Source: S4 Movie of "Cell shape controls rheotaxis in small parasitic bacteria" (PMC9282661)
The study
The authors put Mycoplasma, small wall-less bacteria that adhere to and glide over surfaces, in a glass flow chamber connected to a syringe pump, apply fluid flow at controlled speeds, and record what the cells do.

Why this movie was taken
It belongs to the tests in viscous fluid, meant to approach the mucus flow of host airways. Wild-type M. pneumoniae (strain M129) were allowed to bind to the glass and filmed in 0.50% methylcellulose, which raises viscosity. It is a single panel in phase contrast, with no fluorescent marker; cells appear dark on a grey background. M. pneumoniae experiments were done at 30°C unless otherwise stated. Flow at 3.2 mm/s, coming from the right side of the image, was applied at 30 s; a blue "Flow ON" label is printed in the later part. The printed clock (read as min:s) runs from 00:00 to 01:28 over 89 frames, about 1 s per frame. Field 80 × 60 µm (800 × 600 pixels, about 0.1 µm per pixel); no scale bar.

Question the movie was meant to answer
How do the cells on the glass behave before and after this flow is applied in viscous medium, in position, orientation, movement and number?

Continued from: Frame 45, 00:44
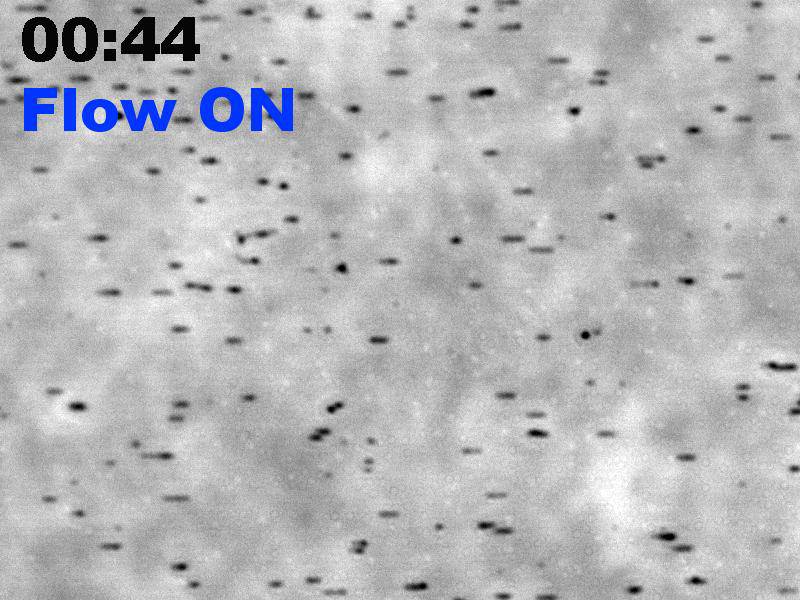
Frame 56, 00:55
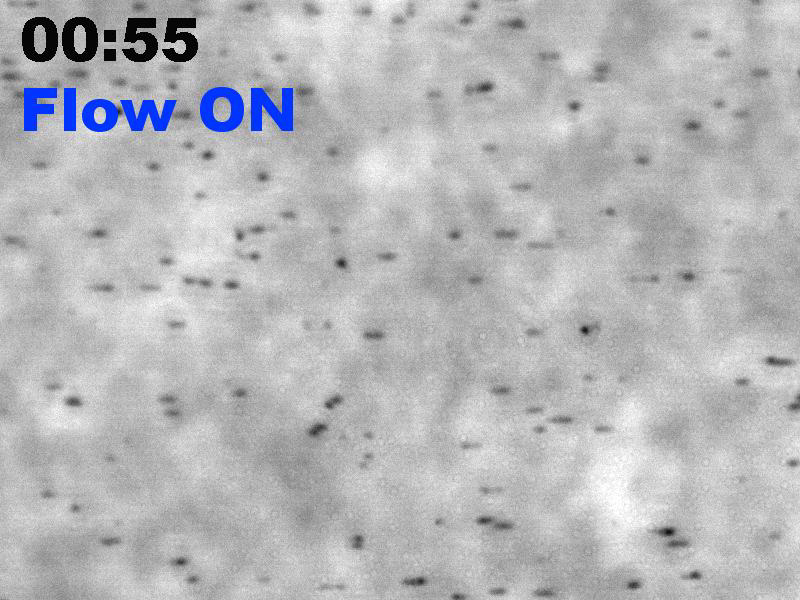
The flow is now overcoming the grip of some cells. About a dozen are missing relative to 44 s, including one of a neighbouring pair left of upper centre, two long rods at lower left and one of a stacked pair at right. Most are already absent when focus is sharp at 51–53 s, so this is probably real detachment rather than blur, and early resistance to drag was not permanent. The losses are scattered and staggered, as expected if cells differ in how many adhesin bonds they hold.

Many remaining rods stay aligned, but several have moved downstream by about 0.5–1.3 µm in 11 s while nearby cells stay fixed along the flow. If the gripping pole faces upstream, as the pivoting suggested, they are probably slipping backward as bonds break and re-form; gliding downstream is not excluded. I see no clear upstream advance.

At lower right a dark cell loses its downstream half by 46 s, probably a partner stripped away. A new rod then appears by 51 s about 2.5 µm upstream of the remaining cell. A partner torn off would have gone the other way, so this rod probably drifted in from upstream and was caught.

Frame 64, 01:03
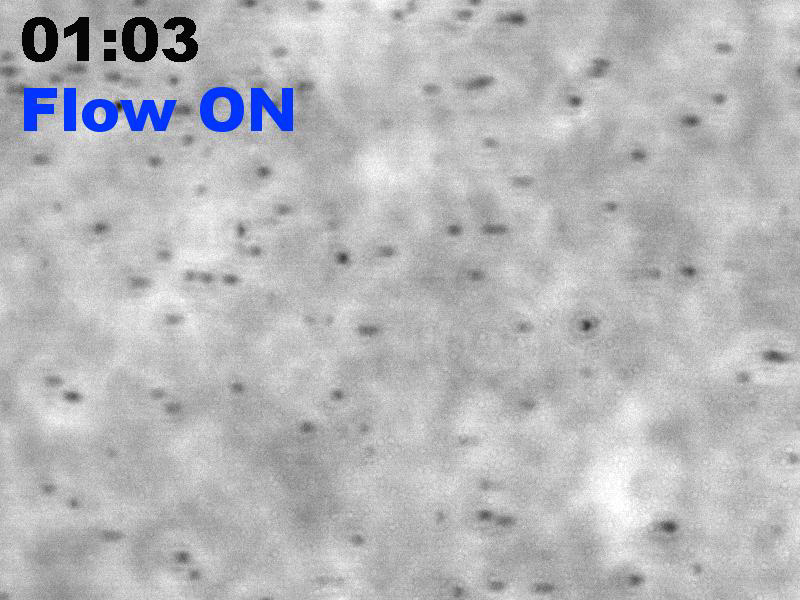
The flow is stripping more cells from the glass, and the loss has sped up: roughly fifteen to twenty recognisable cells disappear in 8 s, most of them after 59 s, when the focus is sharp and they are still present. In a group right of lower centre, two rods go by 60 s and a dark neighbour by 62 s, while at least one other rod there stays. Such near-coincidence may be chance, or a drifting cell may have knocked neighbours loose, or they sat in a weakly adhesive patch. Faint cells lost only in later blur are less certain.

Two dark oblique pairs near lower centre each shrink to essentially a single cell by about 60 s. Those clumps therefore held separable cells, with one partner probably more exposed to drag or gripping mainly its neighbour.

Most survivors stay aligned. A few rods, including two at left, creep about 1 µm downstream while nearby round cells hold position along the flow. This again fits slippage as adhesin bonds break and re-form. I see no clear upstream gliding.

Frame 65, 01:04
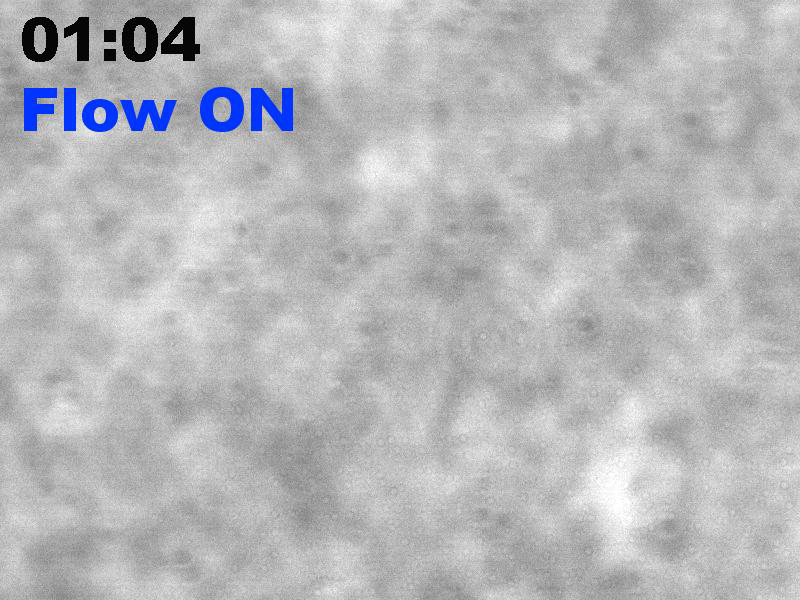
The cells show no readable biological change in this second: the whole field drops out of focus at once, so their near-disappearance is optical and not mass detachment. Losses up to 63 s were scattered and staggered, whereas here round cells, aligned rods and clusters all fade together, along with their outlines.

Faint shadows of many of the darkest cells persist where those cells sat a second earlier, including the compact cells left and right of centre, the pair at lower centre and the dark cell at lower right. At least these cells probably still hold the glass against the flow. Paler rods cannot be followed, so neither further loss, downstream slippage nor alignment can be judged until focus returns. The glass is probably still flexing under the pressure needed to push viscous fluid, as suggested at flow onset, though a manual focus adjustment would look the same.

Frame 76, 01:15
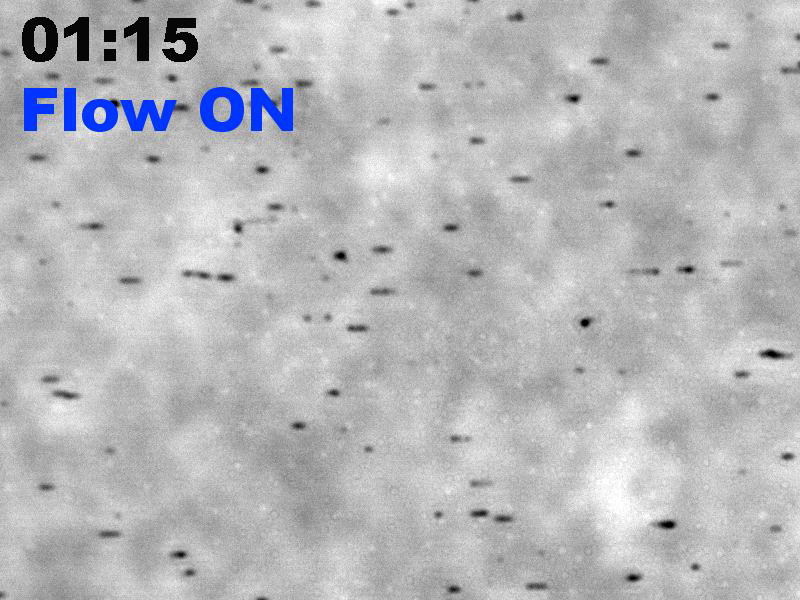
The cells still on the glass remain aligned with the flow, but detachment continues, mostly one cell at a time. Focus returns by 68 s to a field still well populated with adherent cells, so the fade-out was mainly optical, yet it hid real losses: around nine cells last seen at 63 s, several of them at lower left and along the lower edge, are gone. Roughly ten more then disappear while focus is good, including several left of centre and the upstream partner of an in-line pair near the middle. Rods that had held position vanish within a second or two, as expected if the last adhesin bonds fail abruptly.

Binding can still occur under this drag. One level rod appears just left of centre by 72 s and stays through 75 s, and another at right appears at 69 s but is gone by 71 s. Both were probably carried from upstream and caught, and losses clearly outnumber them.

Several surviving rods have also slipped downstream by about 0.3–1 µm since the blur, while the three-cell row shifts little. I see no clear upstream gliding, so in this viscous flow most cells appear to be holding or slowly losing ground.

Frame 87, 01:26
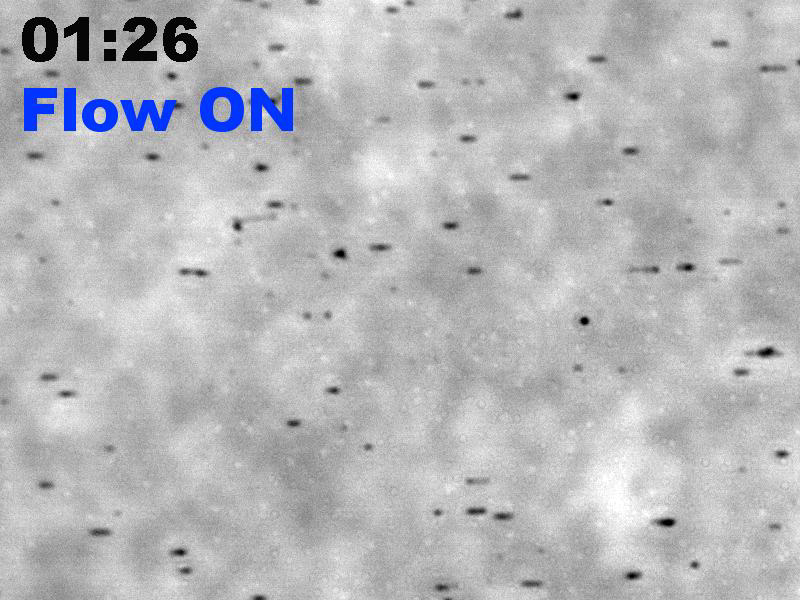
The flow keeps peeling cells away, and some now visibly lose ground before they let go. A rod left of the three-cell row slides about 1.5 µm downstream over 7 s, faster after 77 s, and is gone by 84 s. Nearby round cells barely move, so its adhesin bonds were probably breaking faster than they re-formed until none held. Slippage can thus precede detachment, though other rods vanish with little prior movement.

Roughly ten cells are lost in 11 s, including the upstream member of the three-cell row at 80–82 s. Its two former neighbours stay, so that row was not gripping as a unit. The rod that had been caught just left of centre is also gone by 81 s, so its new grip lasted less than 10 s. Sharp focus at 86 s confirms these losses.

Most surviving rods remain aligned, and several, at lower left, lower centre and upper centre, slip about 1 µm downstream. I see no clear upstream gliding or lasting new attachment. Any propulsion under this viscous drag therefore does not produce visible net upstream progress.

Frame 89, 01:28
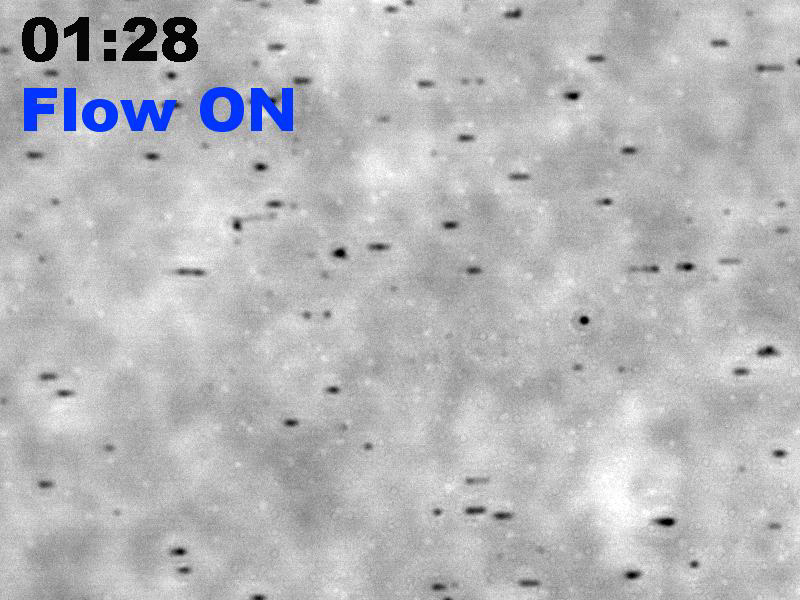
The flow is still testing each cell's grip, and the losses continue one by one. A rod at lower left, which had already crept nearly 1 µm downstream over the preceding seconds, pales by 87 s and is gone by 88 s; slow slippage here again ends in release, as if its adhesin bonds were thinning out. The downstream extension of the dark clump near the right edge also disappears by 87 s while its core stays, probably a partner stripped off, although a swing in posture is possible.

Some survivors keep yielding: the two-lobed rod at left, a rod left of lower centre and two along the lower edge slip about 0.2–0.4 µm downstream, while other dark cells stay fixed. I see no clear upstream glide.

Roughly sixty cells remain, mostly aligned. Overall, cells that steered individually before flow swung into line within seconds, a few being dragged several micrometres at once, and then gradually slipped or detached until nearly half were gone. Adhesion here is strong but finite, and any propulsion is insufficient for visible upstream progress; whether the motors still run cannot be told.

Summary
*Mycoplasma pneumoniae* grips and glides through P1 adhesin complexes, which other work places on an attachment organelle at one pole and which bind sialylated sugars (PMC8498583). Before flow (00:00–00:29), a little over a hundred attached cells glide in viscous medium at up to about 0.2–0.4 µm/s, while some stay fixed. Their wall-less bodies bend and pivot, sometimes curling into compact spots and unfolding again; contacts are temporary. Headings are mixed, with a modest initial alignment that gliding wears away.

Flow begins at 00:30. By 00:31–00:33, rods swing like weather vanes, the clearest around a nearly fixed upstream end, and by 00:44 nearly all lie along the flow. Drag on the freer body, with grip at one pole, probably causes this, although the organelle is never resolved. Nearly all cells stay on the glass at first, though several are dragged about 1.5–4 µm downstream by 00:38 before gripping again. About a dozen are lost by 00:55, fifteen to twenty more by 01:03 and around nine during the blur that follows. Losses continue until about sixty cells remain at 01:28, several having slipped downstream. Fade-outs from 00:31 and at 01:04 are mainly focus loss.

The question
The movie answers clearly for orientation, number and net movement, less so for what the motors do.

- Orientation: 57% of rods lie within 30° of the flow axis at 00:00 and 44% at 00:27; nearly all are aligned by 00:44 and still so at 01:28.
- Number: steady before flow, then falling by nearly half, best compared in the sharp frames at 00:44, 00:52, 00:59, 01:10 and 01:28.
- Position and movement: cells glide in varied directions before flow, about three toward the coming source for each one away. Afterwards they hold, slip about 0.3–1.5 µm downstream (a few farther in the first seconds) or detach. I see no clear upstream gliding. The same measurement does find it in a companion movie at 1.0 mm/s in 0.25% methylcellulose, where upstream movers greatly outnumber downstream ones by the end.

Alignment alone does not show directed gliding. Whether the motors still run, or where the organelle points, cannot be told. That companion differs in both flow speed and methylcellulose, so viscosity's effect is not isolated.

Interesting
1. Detachment lags behind flow. Few losses are apparent by 00:44, then many by 01:03. Adhesin bonds may wear out under sustained load, or force may still have been rising. I am confident of the delay, less of its exact timing because of blur. Test: repeated flow steps with tracer beads measuring near-wall flow, constant focus, and graded sialic-acid competitor.

2. Cells yield in several ways. Some are dragged micrometres within seconds and grip again (00:31–00:38); one rod slides about 1.5 µm before vanishing by 01:24, and another slips nearly 1 µm before going at 01:28; others disappear with little slippage. Bonds might re-form as cells slip, or fail together. The behaviours are fairly clear, the mechanism a guess. Test: fast imaging of slippage in wild-type, P1-depleted and non-gliding but adherent strains, with a labelled organelle.

3. A bias toward the flow source precedes flow. Between 00:00 and 00:29 movers toward it outnumber those away about three to one, while many go across. Companion movies at lower flow show no such pre-flow bias. Alignment left by loading or residual flow could explain it, and the fading alignment fits that. I am fairly confident of the bias, not of its cause. Test: track all cells after loading from either end, with the chamber sealed.

